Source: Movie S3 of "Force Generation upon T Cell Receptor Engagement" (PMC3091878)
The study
The authors bring single human primary CD4+ T cells into contact with a model antigen-presenting cell, an antibody-coated bead on a biomembrane force probe, and follow cell shape, forces on the bead and intracellular calcium.

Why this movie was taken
It shows the "dynamic-probe" protocol with an anti-CD3 coated bead (2.8 µm), which engages the T cell receptor complex. Left panel: brightfield. The T cell is held by the left micropipette; the bead is attached to a red blood cell, which acts as a spring and is held by the right micropipette. The operator brings the bead to the cell, then moves the right pipette during the recording to keep the force on the bead close to zero, so pipette movement is not itself a cell response. Right panel: fura2 ratio (340/380 nm excitation) in colour, reporting intracellular calcium; a higher ratio means more calcium. The colour scale is not given. Frames every 4 s; no printed clock. Scale bar 5 µm.

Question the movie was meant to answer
Do the T cell's shape and calcium change after contact with the bead, and if so how and when?

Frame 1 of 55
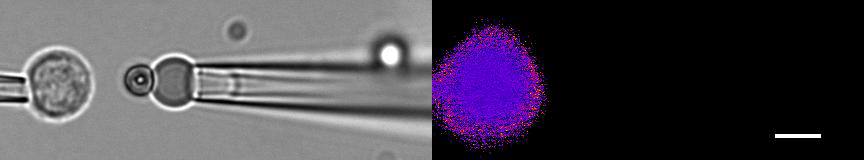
The T cell is at rest and has not yet met its stimulus: it sits round and smooth-edged on its holding pipette, with a clear gap between it and the anti-CD3 bead. In the body, a primary CD4+ T cell reads peptide-MHC on an antigen-presenting cell through its T cell receptor, whose CD3 chains carry the signal inward. Here anti-CD3 replaces that ligand and engages the complex directly. In T cells generally, receptor triggering activates Lck and ZAP-70, then PLCγ1. The IP3 it makes empties calcium from the ER, and the depleted store opens Orai channels in the plasma membrane. The same signalling remodels cortical actin, which sets cell shape and can push or pull on the contact. The red blood cell behind the bead is a passive spring that reports such forces, and because the operator will keep the load near zero, the cell should be largely free to deform on its own terms.

Fura2 gives an even ratio across the cell body, probably the low resting calcium kept by membrane and ER pumps, though without a scale this is only a baseline for comparison. The speckled higher values at the rim are most likely ratio noise where dye signal is weak, not calcium entry. No lamellipodium or protrusion faces the bead.

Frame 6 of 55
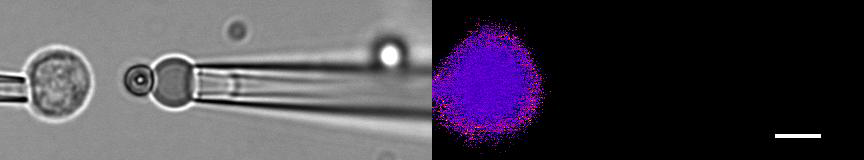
The T cell stays at rest over these 20 s: still separated from the anti-CD3 bead, it has no ligand to engage its receptors. It keeps its rounded outline and sends nothing toward the bead, so its cortex is probably holding a steady tension. The fura2 ratio stays flat across the cell body, with no transient spike, meaning that calcium leak and pump-driven removal remain balanced.

This quiet stretch works as an internal control. Neither suction from the holding pipette nor repeated fura2 excitation has set off a visible calcium rise or shape change so far, although both can stress cells. The high-ratio specks at the rim reshuffle from frame to frame without spreading inward, which supports the earlier reading of noise where dye signal is weak rather than local calcium entry.

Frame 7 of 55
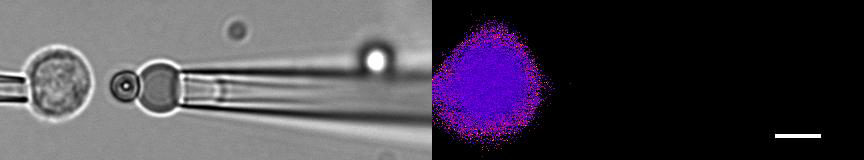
The T cell has still not responded, because its receptors have not yet met the ligand. The operator has advanced the probe, narrowing the gap to the anti-CD3 bead from roughly 3.5 to 2 µm in 4 s, while the cell keeps its round outline on the holding pipette. The movement therefore belongs to the pipette: the cell neither reaches toward the bead nor pulls it in. In other studies resting T cells carry microvilli, mostly shorter than a micron and too thin to resolve here. The remaining gap is probably too wide for them to bridge, so receptor engagement is unlikely so far.

The red blood cell stays round, as expected for a spring with no load on it. The fura2 ratio remains at baseline across the T cell body, so the approaching bead and any fluid it displaces have not set off a visible calcium rise.

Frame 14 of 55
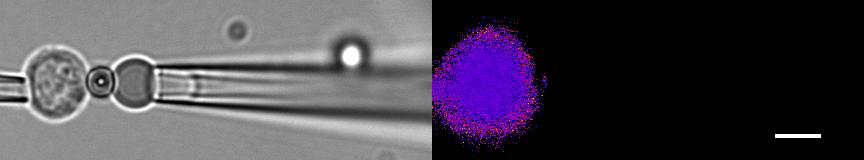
The T cell has now met its stimulus: the bead reaches the membrane at about frame 13, so anti-CD3 can start binding and clustering receptor complexes over the small area of contact. The operator's probe closed the gap. The cell keeps its round outline until the touch, with at most a slight flattening against the bead afterward. That is more likely passive indentation of a soft cortex than active remodelling, since no protrusion or cup rises around the bead. The red blood cell stays round, so the load is still small.

The fura2 ratio across the cell body remains at baseline some 4 to 8 s into contact. This argues against touch alone triggering a calcium rise. It also fits the lag known from other T cell work, during which ZAP-70, LAT and PLCγ1 activity must build up before IP3 releases stored calcium. The isolated specks beside the cell followed the bead inward, so they probably come from the bead rather than from local calcium entry.

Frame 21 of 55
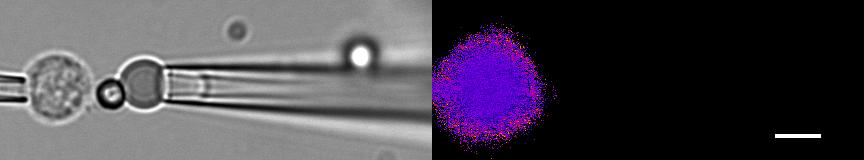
The T cell probably begins to respond mechanically during this interval, clearly only at its end. For about 24 s of contact it stays round and the bead keeps its axial place, presumably as receptor complexes bind anti-CD3 and signalling builds. The bead is not quite still: it slides about 0.3 µm sideways on its red cell by frame 16 and then drifts slowly out of focus, which could be a first weak push or passive settling. Then, between frames 19 and 20, it swings about 0.8 µm off-axis and changes focus while the probe pipette has barely moved, which points to a push from the contact. By frame 21 the bead stands about 1 µm further out, with faint material between it and the cell. Actin polymerisation downstream of the receptor could be driving an early protrusion here.

The operator retracts the probe in that last frame, so the widening itself is not proof of pushing, and the bead pivoting on its red cell or partly detaching remains possible. The cell's fura2 ratio remains at baseline some 32 s into contact. If the protrusion is real, it starts before any visible global calcium rise.

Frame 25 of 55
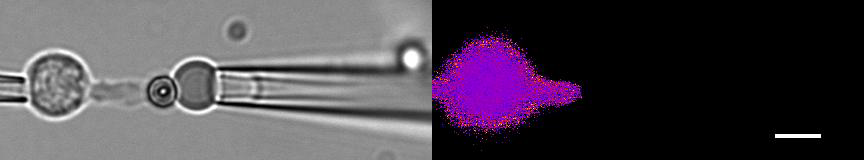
The T cell is now extending a large protrusion that pushes the anti-CD3 bead away, and its calcium begins to rise only afterward. A smooth column about 2 µm wide grows between body and bead, opening the gap from under 1 to about 6 µm in 16 s, roughly 0.3 µm/s. The red cell stays round rather than stretching, so the operator is probably following growth, not drawing the cell out; a pulled membrane tether would also be far thinner. This makes the partial detachment considered earlier unlikely. The column carries fura2, so it holds cytoplasm, yet lacks the body's granular texture. Probably receptor-driven actin polymerisation builds it while excluding organelles.

The ratio holds at baseline through frame 24, then rises throughout the body and protrusion by frame 25, about 44–48 s after contact. That is some 20 s after the first signs of pushing, so growth does not need a global calcium rise to start. Store release with Orai entry is the likely source, but no origin is resolved at 4 s sampling.

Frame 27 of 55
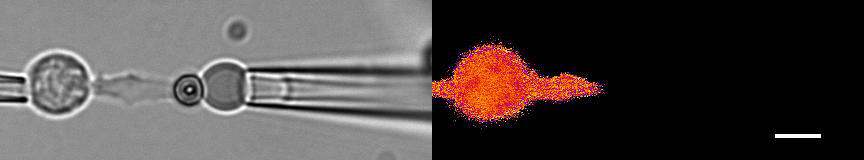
The T cell's calcium now surges while its protrusion keeps growing. Most of the jump comes in a single 4 s step, about 48–52 s after contact, with a small further rise by frame 27; the change at frame 25 was only the foot of this. Body and protrusion switch together within one sampling interval. This fits store release amplified by Orai entry, but cannot show where it began. The fura2 outline of the body shrinks abruptly, probably as dim rim pixels drop out. Brightfield shows a smaller, real change: the body narrows by about 4% in these 8 s and by roughly a tenth since contact, as expected if its cytoplasm is filling the protrusion.

The protrusion lengthens from about 6 to 9 µm, at roughly 0.35 µm/s, so the surge neither stops nor clearly speeds growth. Its mid-portion broadens and turns angular, while dye-filled cytoplasm tapers to reach the bead. A passively stretched column should thin instead, and the red cell is unstretched at frame 26. Continued actin assembly with some lateral spreading is therefore the likelier driver, although actin is not labelled here. At frame 27 the probe step lengthens the red cell by about 0.3 µm, so a light pull now adds to the growth.

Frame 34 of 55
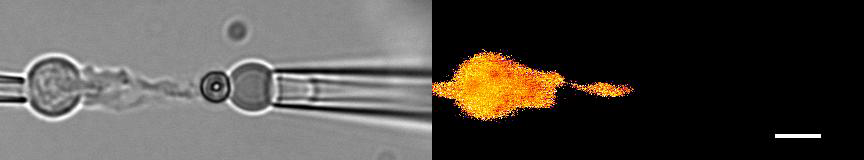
The T cell's calcium keeps climbing, in a slower second phase that adds substantially to the first jump. It peaks at about frames 32–33, some 76–80 s after contact, and has just begun to dip by frame 34, so this is a rounded peak and not a held plateau. The body and broad protrusion base rise together, consistent with Orai entry sustaining the signal after stores have begun to empty, though fura2 cannot separate the sources.

Meanwhile elongation slows: the protrusion lengthens from about 9 to 12 µm, averaging 0.1 µm/s. It does so although the red cell is slightly lengthened, by up to about 0.5 µm just after probe steps, so the cell is lightly pulled and the slowdown is not a push against a stiffer load. The protrusion also reorganises, with a wide, ruffled base and a thin, wavy process reaching the bead. From about frame 30 the base and its surface features drift back toward the body, by about 1 µm in 16 s, while the bead still moves out. This looks like retrograde cortical flow. In T cells spread on anti-CD3 surfaces, calcium influx promotes such actin flow (PMC4956410), so the calcium surge may have favoured it here; the movie shows only the timing. An equally high-ratio pocket appears near the bead and lengthens. The faint stretch between is probably too thin to give enough dye signal rather than severed, since brightfield shows continuous material.

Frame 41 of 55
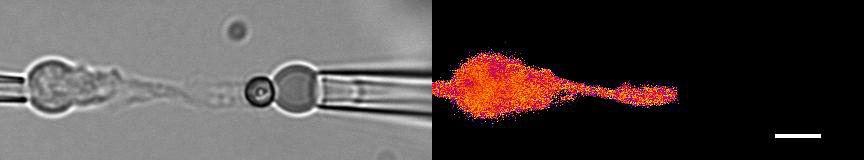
The T cell now resumes extension while its calcium falls from the peak. Elongation is slow until about frame 36, then picks up to roughly 0.2 µm/s, lengthening the protrusion from about 12 to 17 µm. The red cell, lengthened by about half a micron at frame 35, returns almost to its resting length by frame 38 and stays only slightly stretched after that. The faster elongation therefore comes with less pull, not more, which favours active growth. The new length appears at the bead end: the dye-filled pocket there swells from frame 36 into a smooth column about 2 µm wide, while the ruffled base keeps creeping back at about 0.02–0.03 µm/s. Receptors still engaged at the bead may be driving fresh actin assembly there, though actin is unlabelled and cytoplasm pushed in from the body could also fill the tip. The body narrows by about 10% over the interval, and its granular contents merge with the ruffled base. Dye now runs through the thin neck, so the protrusion was not severed.

The ratio has been declining since frame 34, about 84 s after contact, and drops steeply through frame 41 in body and tip alike. Pumps are probably outpacing a weakening influx, perhaps through calcium-dependent Orai inactivation. Peak calcium is therefore not needed for elongation, although whether the decline helps restart it cannot be told from timing alone.

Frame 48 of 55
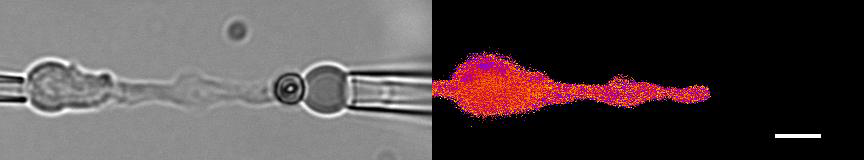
The T cell's protrusion keeps lengthening, but the renewed growth runs down, and part of it is now under tension. The protrusion goes from about 17 to 20 µm, slowing from roughly 0.15 to 0.05 µm/s by the last step, about 140 s after contact. In frames 43–47 the red cell is lengthened by up to about 0.7 µm, the largest stretch so far, so the probe slightly outruns the cell and the cell pulls back on the bead. A mid-protrusion bulge and the granular front of the body drift toward the body at about 0.03 µm/s while the tip moves out, so length is added or drawn out on the bead side while the shaft flows backward. The formerly thin neck fills and widens as the body narrows further, so cytoplasm is probably moving out of the body. From about frame 46 a waist forms between bulge and tip, in the segment caught between the backward-moving shaft and the outward-moving bead. Stretching there is a plausible cause, with weaker actin support or local contraction as alternatives.

The fura2 ratio stops falling steeply: after a last small drop it stays almost level from frame 43, well above baseline. Influx and pumping are therefore probably close to balance for a while. The protrusion reads slightly lower than the body, perhaps because membrane pumps clear a thin process faster. A low-ratio patch in the upper body may be the nucleus or another dye compartment. No new calcium spike accompanies growth.

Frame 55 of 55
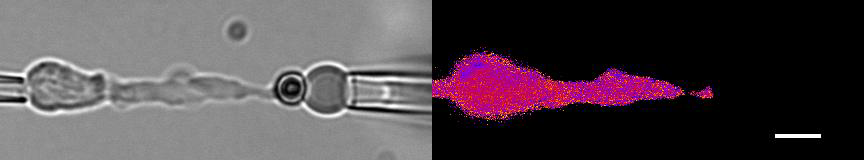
The T cell has stopped advancing the bead, while the protrusion behind it flows back toward the body. With the probe held still, the bead gains about 0.2–0.3 µm until frames 51–52 and then slips back by 0.1–0.2 µm. The red cell first relaxes, then lengthens slightly again. The reversal is small, but it suggests that growth is giving way to a weak pull. The mid-protrusion bulge and the body's granular front keep moving toward the body at about 0.03 µm/s, so the shaft retracts although overall length is nearly constant. The waist shifts about 2 µm toward the bead as cytoplasm fills the segment behind it, then narrows from about 1 µm until dye is almost interrupted at frame 55. Brightfield still shows a thin link to the bead, so this is probably not severed. Stretching between the backward-flowing shaft and the anchored bead could thin the tip, and fading actin support or local actomyosin contraction could add to it.

Calcium, almost level until frame 50, resumes its fall and declines steadily through frame 54 and slightly further by frame 55, in body and protrusion alike. It still lies above baseline about 168 s after contact. Pumping presumably exceeds influx throughout the cell. The stall was under way before this renewed fall, so the fall probably did not cause it.

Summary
A T cell turns receptor engagement into two linked outputs, cytoskeletal remodelling and calcium signalling. This cell stayed round with low, steady calcium until its membrane met the anti-CD3 bead at about 48 s (frame 13). The bead shifted slightly within 12 s, and some 28 s after contact the cell clearly displaced it. It then extended a cytoplasm-filled protrusion at about 0.35 µm/s with the red cell spring unstretched, most likely by actin assembly. Calcium began to rise about 44–48 s after contact, jumped within one 4 s step, climbed more slowly to a peak at 76–80 s and then fell, as expected from store release plus Orai entry followed by clearance. Near the peak, growth slowed, the base ruffled and its surface began to flow back toward the body. From about 92 s elongation resumed near the bead, taking the protrusion to roughly 20 µm by 140 s, partly under a light pull from the probe. Calcium levelled off from about 120 to 148 s, then fell again to a level still above baseline at 168 s. The bead meanwhile stalled and slipped back slightly, a waist narrowed behind it, and the shaft kept flowing backward.

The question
The movie answers clearly for this cell that both shape and calcium change after contact. Frames 1–14 show the quiet baseline, frames 19–25 the start of pushing, frames 25–33 the calcium rise, and frames 34–55 its stepped decline alongside renewed growth and stalling. Pushing comes first: the column is well developed before the ratio rises at frame 25, although its exact start is blurred by bead pivoting and probe retraction. Two other cells of the same study, one with a fixed probe, also displace the bead before their calcium rises. Cause is answered only partly. A T cell facing an anti-CD18 bead stayed round without such a protrusion, which supports receptor specificity for shape but is a single cell without calcium. The movie cannot separate calcium sources, exclude small local signals, or show that either response drives the other. The probe was not perfectly force-free: the red cell lengthens by up to about 0.7 µm after frame 26, so later elongation mixes growth with a light pull.

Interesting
1. The shaft flows toward the body at about 0.03 µm/s from frame 30 onward while the bead end advances, so new length enters near the bead. I am fairly sure of the flow, less of the mechanism. In T cells spread on anti-CD3, calcium influx promotes retrograde actin flow (PMC4956410), and flow here begins near the calcium peak. In a LifeAct-labelled companion cell the label is strongest in the proximal protrusion, with a smaller spot toward the tip. Fast LifeAct imaging with calcium removed after the surge, and Arp2/3, formin or myosin inhibitors, would test the link.

2. A cell about 7 µm wide makes a protrusion near 20 µm long, and its body narrows by about a quarter. The narrowing begins as the protrusion grows, so cytoplasm is probably moved out of the body, and much extra apparent membrane area is needed. Unfolded microvilli or exocytosis could supply membrane. The need is fairly certain, the source a guess. Surface-labelled membrane, scanning electron microscopy and capacitance recording could test it.

3. The waist near the bead narrows while length barely changes and the bead slips back by 0.1–0.2 µm. The tip may be stretched between a retreating shaft and the anchored bead, perhaps at the start of a pulling phase like the one another cell of the study shows, or pinched as actin support fades. My confidence is low. Longer recording, myosin II imaging and blebbistatin, in a form compatible with fura2 excitation, would help.

